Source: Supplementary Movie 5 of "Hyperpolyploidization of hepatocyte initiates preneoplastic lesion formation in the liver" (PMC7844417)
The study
The authors inject young mice with diethylnitrosamine (DEN), a liver carcinogen, or saline, and study the DNA content, nucleus size and division of hepatocytes.

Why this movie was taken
It is one of a set of time-lapse recordings used to classify how single primary hepatocytes divide. Mice (ICR strain) were injected at 15 days of age and hepatocytes were isolated at 25 days, plated on collagen and filmed from about 24 h after seeding. It is not stated whether this cell came from a DEN or a saline mouse; the text suggests DEN. Single-panel, grey-scale phase contrast with a 20x objective, no fluorescent marker. Frames are 10 min apart; the printed clock appears to read days:hours:minutes, and the film lasts about 43 h. Cyan arrows added by the authors mark nuclei; red arrows mark a cell boundary. No scale is given.

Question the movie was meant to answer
How does the followed hepatocyte behave over time, and what happens to the number of cells, the number of nuclei per cell and the nucleus size?

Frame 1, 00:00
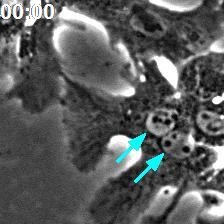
The followed cell is a primary hepatocyte in interphase, apparently with two nuclei sharing one cytoplasm. The arrowed nuclei lie nearly touching, with smooth outlines and several dark nucleoli each, so both envelopes are intact and the chromosomes are not condensed. They look similar in size, which would fit equal DNA content, but phase contrast cannot measure ploidy. No clear membrane runs between them, although the cell's outer borders are hard to trace. The surrounding cytoplasm is flat and granular, probably packed with mitochondria and vesicles, as expected of a hepatocyte attached to collagen. It borders other spread cells; the smooth, bright-rimmed oval nearby has the even grey of bare collagen, so it is probably a gap the cell layer has not yet closed.

In rodent liver, binucleate hepatocytes become common around weaning, close to the age of these mice, mostly because cells finish mitosis without completing cytokinesis, and such cells can go on to give two mononucleate daughters of higher ploidy (PMC3485502). When such a cell re-enters the cycle, both nuclei usually replicate and their chromosomes can gather on a common spindle. Successful cytokinesis then gives two daughters with one larger, higher-ploidy nucleus each; failure leaves the DNA in one cell. The cell could also simply stay quiescent. DEN damages DNA and provokes regenerative growth, so the recording asks which route this cell takes. Nothing yet indicates commitment to mitosis.

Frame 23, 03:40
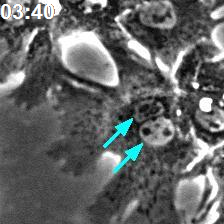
The cell stays in interphase with two nuclei. Dark nucleoli persist in both, whereas they normally disperse as a cell enters mitosis, so there is still no sign of commitment to division. The nuclei remain pressed together and shift jointly through the cytoplasm, their axis turning slightly. Bright seams sharpen along the borders with neighbouring hepatocytes, but none forms between the two nuclei. Together these strengthen the reading of one binucleate cell. Cytoskeletal forces probably move the pair as the cell adjusts its spread on collagen. The seams could be early bile canaliculi, which cultured hepatocytes re-form at their contacts, or simply gaps or thick edges between cells.

From about 02:30 the upper nucleus becomes darker, flatter and harder to outline, while its partner stays round and clear. It has probably tilted or slipped under granular cytoplasm, or left the focal plane; chromosome condensation in one nucleus alone is less likely, because nuclei sharing a cytoplasm usually enter mitosis together. Its apparent shrinkage therefore says nothing reliable about DNA content.

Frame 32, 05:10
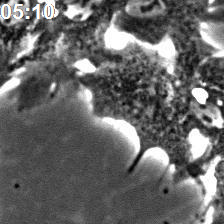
The binucleate cell has most likely entered mitosis. At 04:50 both nuclei still have outlines, and the lower one still has dark nucleoli; ten minutes later only a faint round trace remains near the lower nucleus, and by 05:10 neither can be found within granular cytoplasm. Neighbouring nuclei stay visible, so focus loss is an unlikely cause. Cdk1 activity probably disassembled both nuclear lamina and nucleoli, mixing the nuclear contents with cytoplasm. Loss of both within one 10-minute step fits two nuclei sharing one cytoplasm.

The cell's broad, thin margin also pulls back, slightly by 05:00 and then fast by 05:10, exposing substrate and leaving thick, bright, lobed edges. This fits mitotic rounding, in which adhesions loosen and cortical actomyosin tension rises. Detachment or death remains possible, but the cell shows no violent blebbing or fragmentation.

No metaphase plate is resolved, so whether the chromosomes share one spindle is unknown. The smooth, bright-rimmed gap in the cell layer shrinks and closes by 04:40 as the surrounding cells spread over it.

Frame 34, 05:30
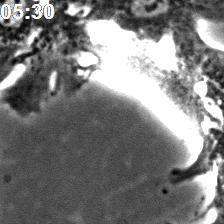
The hepatocyte keeps rounding up, which strengthens the reading of mitotic entry. By 05:20 its lobed free margin has merged into a smoother, taut edge and drawn back toward the cell body. By 05:30 brightness has spread inward from this edge and from the opposite border, leaving granular cytoplasm clear in only part of the cell. Thickening probably accounts for much of this, though phase halo exaggerates it.

Underneath, RhoA-driven cortical actomyosin contraction and osmotic swelling probably pull the cell upward as its collagen adhesions disassemble. The cell becomes elongated rather than spherical, probably because contacts with neighbouring hepatocytes still hold it. Rounding in other cells makes room for spindle assembly; here the glare hides any chromosomes or spindle. No cleavage furrow is visible, and without blebs or fragments death looks less likely, though not excluded.

A dark process beside the cell now projects over the bared substrate; it may be a neighbour's protrusion or a retraction remnant.

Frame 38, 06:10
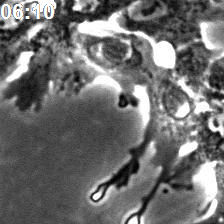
The hepatocyte divides into two cell bodies, confirming mitosis and making death unlikely. By 05:40 a cleft separates two thick granular masses, and by 05:50 two distinct bodies lie apart. Ingression therefore took roughly 10 to 20 minutes, about 40 minutes after the nuclei vanished. An actomyosin ring positioned by the anaphase spindle probably drove it. The elongation at 05:30, which I attributed to neighbour contacts, may partly have been anaphase stretching.

Both daughters then flatten as cortical tension falls and adhesions reform. Their glare fades, and dark processes reach onto the bared collagen, some tipped with bleb-like loops, probably actin-driven protrusions. By 06:00 each contains an oval, outlined body, perhaps a reforming nucleus within dense cytoplasm, while the bright crescents could be vacuoles or gaps.

One nucleus per daughter would fit two nuclei pooling chromosomes on one spindle, but nuclear number and size are still unclear. Thin grey cytoplasm still seems to link the daughters, so abscission is unproven and furrow regression remains possible.

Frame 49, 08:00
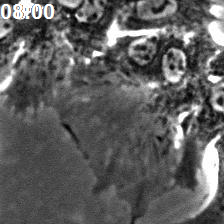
The division products return to interphase, each half with a single nucleus. From 06:50, the oval bodies suspected of being reforming nuclei show pale interiors and distinct dark nucleoli, so envelopes have closed, chromosomes are decondensing and rRNA transcription has probably resumed. One nucleus per half supports two nuclei pooling chromosomes on one spindle, but doubled DNA content is not shown; post-mitotic swelling still affects size.

The nuclei now draw together, the gap between them more than halving, probably as microtubules and spreading forces recentre them. The pale band separating the halves narrows to a thin seam by 07:20 and is no longer clear by 08:00. The daughters could be pressing into a tight junction, or the furrow could be regressing into a binucleate cell; this frame cannot decide.

Meanwhile the dark processes widen, their loops vanish by 06:50, and by 07:40 one broad lamella re-covers much of the collagen. Actin-driven spreading probably builds it, with contractile bundles straightening its free edge between anchorage points.

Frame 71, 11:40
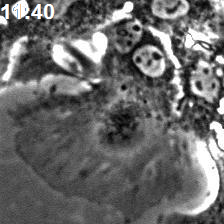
The two daughter nuclei stay in interphase and end up packed together, which leans towards furrow regression and a new binucleate cell without proving it. They close up by 08:20 to 08:40, when wavy folds lie between them and the lower nucleus is distorted and partly masked. By 09:50 it is clear again and a narrow band of dark cytoplasm reopens between the two, with no bright seam in it; by 11:40 both are smoothly oval and touching. The folds could be a buckled envelope or a membrane still separating two daughters. By 10:30 a bright seam runs around the outer side of the pair, against the neighbours, while no comparable seam divides them. A thin, overlapping boundary could still be invisible in phase contrast. The shape changes make nuclear size a poor guide to ploidy.

The lamella keeps advancing over collagen, probably by actin polymerisation at its free edge, while a gap opens beside the neighbour at its rear by 11:40. Dark granules gather below the nuclei from 10:30 and condense into a round patch by 11:40, probably organelles drawn inward along microtubules or a locally thickened dome of cytoplasm.

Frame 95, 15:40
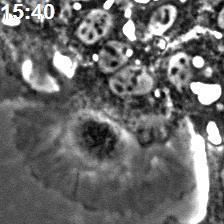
The two daughter nuclei remain in interphase and press into a stable pair, which still fits a binucleate outcome without proving it. Their facing sides flatten against each other by 13:40, and the upper nucleus becomes easier to see. By 15:40 the lower one is stretched sideways, but its nucleoli remain distinct, so crowding probably shapes it and its width is not a ploidy readout.

The bright seam separating the pair from the neighbouring hepatocyte thins, returns in part, then breaks into beads and rounded bodies by 15:40. It could be a canaliculus-like lumen being remodelled, or a gap closing as cells seal together. Because a border can lose its seam, the missing seam between the nuclei is weaker evidence for furrow regression than I suggested.

The lamella has largely stopped advancing. Its granular patch loosens around 13:00, then compacts, with a bright ridge now between it and the nuclei. This could be a cytoplasmic fold or a cell border, so the lamella may not belong to the cell containing these nuclei.

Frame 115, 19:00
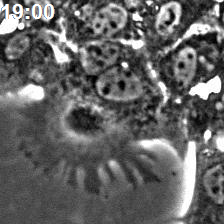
The daughter nuclei remain in interphase as a tight pair, and the evidence now leans further towards one binucleate cell. From about 16:50 a bright seam develops between the upper nucleus and the neighbouring hepatocyte's nucleus, and by 17:50 another runs down the pair's far side. These seams partly enclose both nuclei, while only their outlines meet between them. The seams may be canaliculus-like spaces or simply gaps between cells, and an overlapping membrane could still separate the nuclei.

Both nuclei look broader by 19:00, with distinct nucleoli. Interphase growth or flattening could explain this, so ploidy remains unproven.

The lamella now retracts. By 16:50 a bright-rimmed gap opens near its side, and its margin frays into dark fingers with brighter clefts between them. Actomyosin contraction probably pulls the edge back between points still adhering to collagen. The granular patch moves closer to the nuclei, and the ridge I suspected of being a cell border gives way to a ring around the patch, so that border now looks less likely.

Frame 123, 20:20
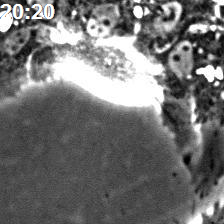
The cell most likely enters a second mitosis, about 14 hours after the first division. Both nuclei keep their outlines at 20:00, yet neither remains at 20:10, while neighbouring nuclei stay clear. Envelope breakdown in both within one 10-minute step fits Cdk1 acting through one shared cytoplasm. The broad lamella, still held by taut fingers at 20:10, then collapses by 20:20 into a single thick, elongated body, as cortical contraction overcomes loosening adhesions. Losing the nuclei before rounding repeats the first mitosis and makes death less likely.

Together these strongly support the first furrow having regressed, leaving one binucleate cell, although two tightly apposed sisters dividing in step are not fully excluded. The lamella's earlier retraction may have been premitotic loosening. Replication probably occurred in between, but glare hides the chromosomes and spindle.

The granular patch develops a bright centre from 19:30, and this flares into a brilliant disc by 20:00, while both nuclei are still visible; it is perhaps a thickening dome or a vacuole. It can no longer be distinguished at 20:20.

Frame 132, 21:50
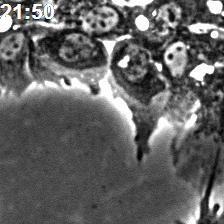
The binucleate cell completes its second mitosis as two bodies, each with a single nucleus. It rounds and thickens until its interior is almost lost in glare at 21:00, and by 21:20 two separate dark bodies have replaced it. Nuclear outlines and nucleoli are evident in both by 21:40, so the envelopes have reformed. Two sister cells dividing in step should have yielded four products. Only two are visible, which further supports regression of the first furrow.

Two nuclei have become one per daughter, so their chromosomes probably pooled on a common spindle, which would put more DNA in each nucleus than either parent nucleus held before replication. Size cannot confirm this while the nuclei are still expanding.

The daughters touch at a narrow point, where a midbody bridge could persist, so regression remains possible. Both respread over the bared collagen, one behind a tapering process. Bright material beside one nucleus may be a vacuole or a gap.

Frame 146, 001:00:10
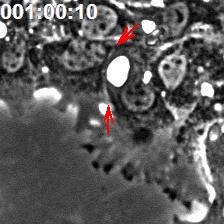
The two daughters reseal their contact while keeping a boundary, which favours completed cytokinesis this time. The open notch between them closes by 23:20, leaving a thin curved seam, marked by the authors' red arrows, with one cell's nucleus on each side. It is still traceable at 00:10, nearly three hours after cleavage; after the first division the corresponding seam had faded by about two and a half hours. Adhesion junctions probably zip the membranes together, but abscission itself is not resolved.

The daughter behind the tapering process respreads fast: the process fans out by 22:40 and becomes a broad lamella by 23:20, its dark, scalloped edge suggesting actin ruffles and new adhesions.

Beside this daughter's nucleus the bright body swells into a large smooth oval, probably a fluid-filled vacuole or a canaliculus-like lumen. Squeezed between it and a smaller bright body, the nucleus looks waisted by 23:00. Its lower lobe then rounds up as the upper fades, perhaps because the nucleus slips past or is partly masked, so its apparent size says little about ploidy.

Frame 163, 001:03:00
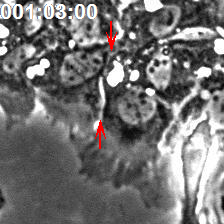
The two daughters keep and strengthen their shared boundary, so the second cytokinesis now looks complete: two cells with one nucleus each. The thin seam brightens from 00:40 and becomes a crisp slit by 02:00, still running between the nuclei at 03:00, about 5 h 40 min after cleavage. Two separate cortices pulling slightly apart, or fluid collecting at the contact, could both explain this; furrow regression should have erased it. Abscission itself remains unresolved.

Both nuclei stay in interphase with distinct nucleoli. The lower one regains a full, rounded outline, so its earlier waist was probably compression or masking. It also looks larger, which may reflect nuclear growth or flattening and does not prove higher ploidy.

The bright oval beside it becomes lobed, then shrinks by 03:00, probably losing fluid, as a contractile canaliculus-like lumen or a vacuole could.

The lamella gives up ground on its far side, where a thick neighbouring cell extends blunt processes amid bright gaps; its dark edge spots fade, suggesting adhesion turnover.

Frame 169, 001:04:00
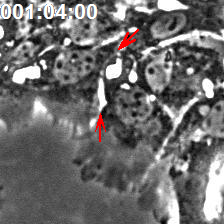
The two daughters remain separate mononucleate cells, about 6 h 40 min after cleavage, further strengthening the case for completed second cytokinesis. Their boundary remains traceable between the nuclei, but its bright slit shortens from the lamella end and thickens into a lens by 04:00. The membranes may be sealing there while fluid collects in the remaining pocket, as in an early bile canaliculus; local cortical tension could also reshape a simple gap. Both nuclei keep distinct nucleoli and show no sign of a third mitosis.

Faster change occurs where the lower daughter meets its thick neighbour. The neighbour's blunt process throws out a small loop at 03:10, then flattens, and by 03:40 granular cytoplasm fills much of the bright gap. The cells' ragged border lengthens into a thin, straight seam by 04:00. Actin-driven spreading probably brings the membranes together and cadherin junctions may then stabilise them, so the lamella's earlier loss of ground now looks partly like the making of a new contact.

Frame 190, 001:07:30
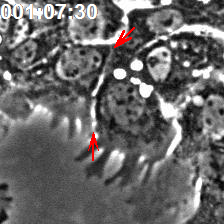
The second division's two products remain separate mononucleate cells about 10 h after cleavage. Their boundary strengthens the case for completed cytokinesis: the lens-shaped pocket persists to 05:40, then narrows as the seam lengthens, and by 07:00 it runs between the nuclei almost to the free edge. Fluid probably spreads along or leaves the contact as the membranes draw together.

The lower daughter's contact with its neighbours is less stable, so I was too quick to suggest that the straight seam at 04:00 was a settling junction. It widens by 05:10, breaks into two bright pockets by 05:40, and forms one large pocket where several cells meet by 07:00. Half an hour later this has mostly shrunk. Contractile cortices pulling the corner open, or a canaliculus-like lumen filling and then draining, could explain this.

The lower daughter's free margin retracts into taut dark fingers separated by bright clefts, probably under actomyosin tension between remaining adhesions. Similar fraying preceded the second mitosis, but both nuclei still have distinct nucleoli, so a third is not under way.

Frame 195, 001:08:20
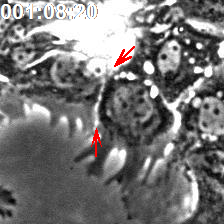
A neighbouring hepatocyte, not either daughter, now probably enters mitosis. Its nucleus, beyond the upper daughter, still has its outline at 07:40, but coarse dark grains have replaced the discrete nucleoli, perhaps condensing chromatin; by 07:50 it is a blurred disc and by 08:00 it is lost in granular cytoplasm. The cell then draws together and by 08:20 becomes a dazzlingly bright mass. Nuclear loss before rounding repeats the sequence seen twice in the followed lineage, with Cdk1 activity and cortical contraction the likely drivers. No spindle or furrow is visible, so death remains possible.

Rounding opens bright gaps at its contacts and drives the outer end of the daughters' boundary inward, yet the seam between them persists, suggesting that the second cytokinesis holds up under mechanical strain. The upper daughter's nucleus also deforms: from 07:50 its end nearest the seam becomes a bright ring around a dark spot. This is probably a squeezed-out nuclear lobe holding the nucleolus seen there before, though a vacuole is possible. The lower nucleus keeps its nucleoli but shows curved folds by 08:20, so neither daughter's nuclear size is a reliable ploidy guide here.

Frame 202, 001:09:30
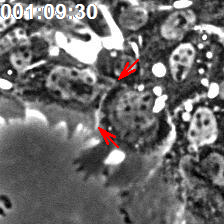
The neighbouring hepatocyte leaves its rounded state and respreads, which makes mitosis more likely than death. It stays dazzling until 08:40, but by 09:00 the glare has collapsed into separate bright gaps. A bright cleft now lies between a dark granular body next to the daughters' boundary and a second grey body beyond the upper daughter, which suggests two products, although no ingressing furrow was caught. From 09:10 a faint oval, probably a re-forming nucleus, appears in the body by the boundary; none is clear in the other. The rounder nucleus farther out probably belongs to another neighbour, because one lay in a similar place before the glare.

As the neighbour softens, the followed pair relaxes too. The upper daughter's nucleus is a full, lobed outline by 09:00, its bright end joined to the rest and holding a dark nucleolus by 09:30, supporting a squeezed nuclear lobe over a vacuole. The lower nucleus loses its folds and looks broad and round with several nucleoli, so at least part of its earlier distortion was reversible.

The seam between the daughters thins and curves but persists, 12 hours after cleavage, so they remain two mononucleate cells. Some clefts along the lower daughter's margin fill in as its dark, scalloped edge advances, probably through renewed actin-driven spreading.

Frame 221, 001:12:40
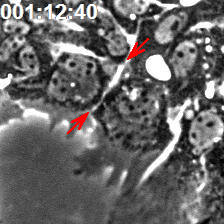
The two daughters remain separate mononucleate cells, more than 15 hours after cleavage, which makes regression of the second furrow very unlikely. Their seam sharpens, straightens and opens into a bright slit at its outer half by 12:40. Fluid may be collecting there, as in a canaliculus-like lumen, or opposing cortices may be pulling apart. The lower daughter's far contact also becomes a long, bright slit from 11:40.

Neither daughter enters mitosis, although the interval between the first two divisions has now passed. The upper nucleus rounds out with clear nucleoli. The lower looks like a ring around a dark, speckled centre at 12:10, but nucleoli are recognisable again at 12:40, so overlying granules or vesicles are likelier than condensation.

The neighbour's nucleus is clear by 10:30 within a cell bounded by new seams, strengthening mitotic exit there; its products remain uncounted. Near the lower nucleus, one bright body shrinks while a rounder one farther out enlarges, perhaps through vacuolar fluid movement or fusion.

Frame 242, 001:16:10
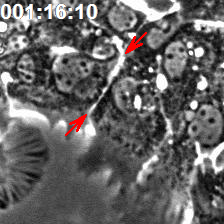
The two daughters remain separate mononucleate interphase cells nearly 19 hours after cleavage, and neither shows mitotic entry. Their shared slit widens until 14:20, then narrows by 15:40 into a long seam reaching almost to the free edge, probably as fluid drains or redistributes and the membranes close up.

The lower daughter also seals against its neighbours. A forked bright slit at 14:20 loses one branch by 15:00, and the other becomes a thin seam. The large bright oval breaks up between 13:50 and 14:20; a remaining drop then lies in line with this seam. That favours an intercellular, canaliculus-like lumen over the vacuole I suggested, though neither is proven.

The lower nucleus is round with clear nucleoli at 14:20, but bright vesicles lie over or against it from 15:00 and partly obscure it by 16:10. Crowding or masking still makes its size unreliable.

From about 14:30, a ribbed lamella, probably from a cell outside the field, spreads over bare collagen; its radial ridges may be actin bundles or membrane folds.

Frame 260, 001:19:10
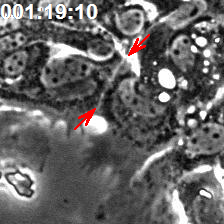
The two daughters remain separate mononucleate cells nearly 22 hours after cleavage, and neither enters mitosis. Their shared slit stays open until 18:10, then closes to a faint grey line by 18:40, while a bright wedge enlarges at its outer end. Fluid probably drains into that corner as the membranes draw together; because the line remains traceable, this looks like closer apposition rather than furrow regression.

The bright vesicles over the lower nucleus merge, then move off it by 18:40 to lie beside the large oval drop. The nucleus is left broad, notched and less sharply outlined, so masking was only part of its distortion. The upper nucleus is also partly folded or overlapped, and neither size indicates ploidy reliably.

The thin seam below the large drop fades by 18:40, leaving the drop smooth and isolated, so I leaned too far towards a canaliculus-like lumen: a vacuole is again equally plausible. The ribbed lamella loses its ridges within 30 minutes but does not leave. It flattens by 16:40 into a thin, nearly featureless sheet whose upper part still covers collagen at 19:10, while its lower part withdraws and thick, bright, folded processes take its place. Ridges probably smooth out as the membrane settles, and part of the edge later retracts.

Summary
The followed hepatocyte starts in interphase with two nuclei in one cytoplasm. Between 04:50 and 05:00 both nuclei vanish, and the cell rounds and cleaves by 05:50. Probably Cdk1 dismantles both envelopes, the two chromosome sets meet on one spindle, and cortical actomyosin rounds and splits the cell. The spindle is hidden by glare here, but another hepatocyte of the same study, filmed in Supplementary Movie 4, loses two nuclei together and shows a single metaphase plate.

Each half re-forms one nucleus by 06:50, but the seam between them is gone by 08:00. The nuclei draw together into a pair, so the first furrow most likely regressed and restored a binucleate cell.

About 15 hours after the first loss of nuclei, both nuclei disappear again between 20:00 and 20:10. The cell rounds and by 21:20 forms two bodies, each with one nucleus by 21:40. This time a boundary persists, narrowing and widening but traceable to 43:10. The daughters respread and stay in interphase. Contractile margins, neighbour contacts and a neighbour's probable mitosis reshape their nuclei, but neither divides again.

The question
The movie answers partly. Cell and nuclear counts go from one binucleate cell (00:00), through two single-nucleus halves (06:50), most likely back to one binucleate cell (08:00–19:50), to two mononucleate cells (21:50–43:10). The final count is well supported by a boundary lasting almost 22 hours, although abscission itself is never resolved. The intermediate state is inferred from the lost seam, the loss of both nuclei within one 10-minute step and only two products instead of four.

Nuclei are larger at the end. Outlines fitted by eye give each final nucleus roughly twice the projected area of a starting nucleus (001:14:20 against 00:00). At a similar age after division they are about 1.4 times larger after the second division than after the first (5 h 40 min against 6 h 40 min). Doubling the volume at constant shape would give 1.6, so this fits pooling at each mitosis, for example 2×2n to 2×4n to two 8n nuclei. Flattening and squeezing distort area, the starting ploidy is assumed and no DNA was measured.

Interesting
First, cytokinesis failed once and later succeeded in the same lineage. Perhaps midbody anchoring or abscission failed, or the respreading halves pulled the furrow open. I am fairly sure of the failure, not its cause. Membrane and midbody markers with H2B imaging, plus RhoA or adhesion perturbation, would test it.

Second, neither daughter entered mitosis in almost 22 hours, although the previous interval was about 15. In other work, extra centrosomes after failed cytokinesis activate p53 through the PIDDosome, which limits hepatocyte ploidy in mice; a part for LATS is debated (PMC5287111). Yet this cell did divide again after its first failure, and crowding, culture ageing or a longer cycle could explain the pause too. The absence is certain within the movie; arrest is a guess. FUCCI, EdU and p21 staining in p53-deficient cells would help.

Third, bright bodies swell, shrink and shift mostly beside one daughter's nucleus; a smaller one had lain against the nuclear pair from about 16:20 to 19:00. They could be vacuoles, lipid droplets or canaliculus-like lumens, and could cause its notches. I am unsure. BODIPY, extracellular dextran and a fluorescent bile acid would distinguish them, with lamin imaging to follow the nuclear shape.

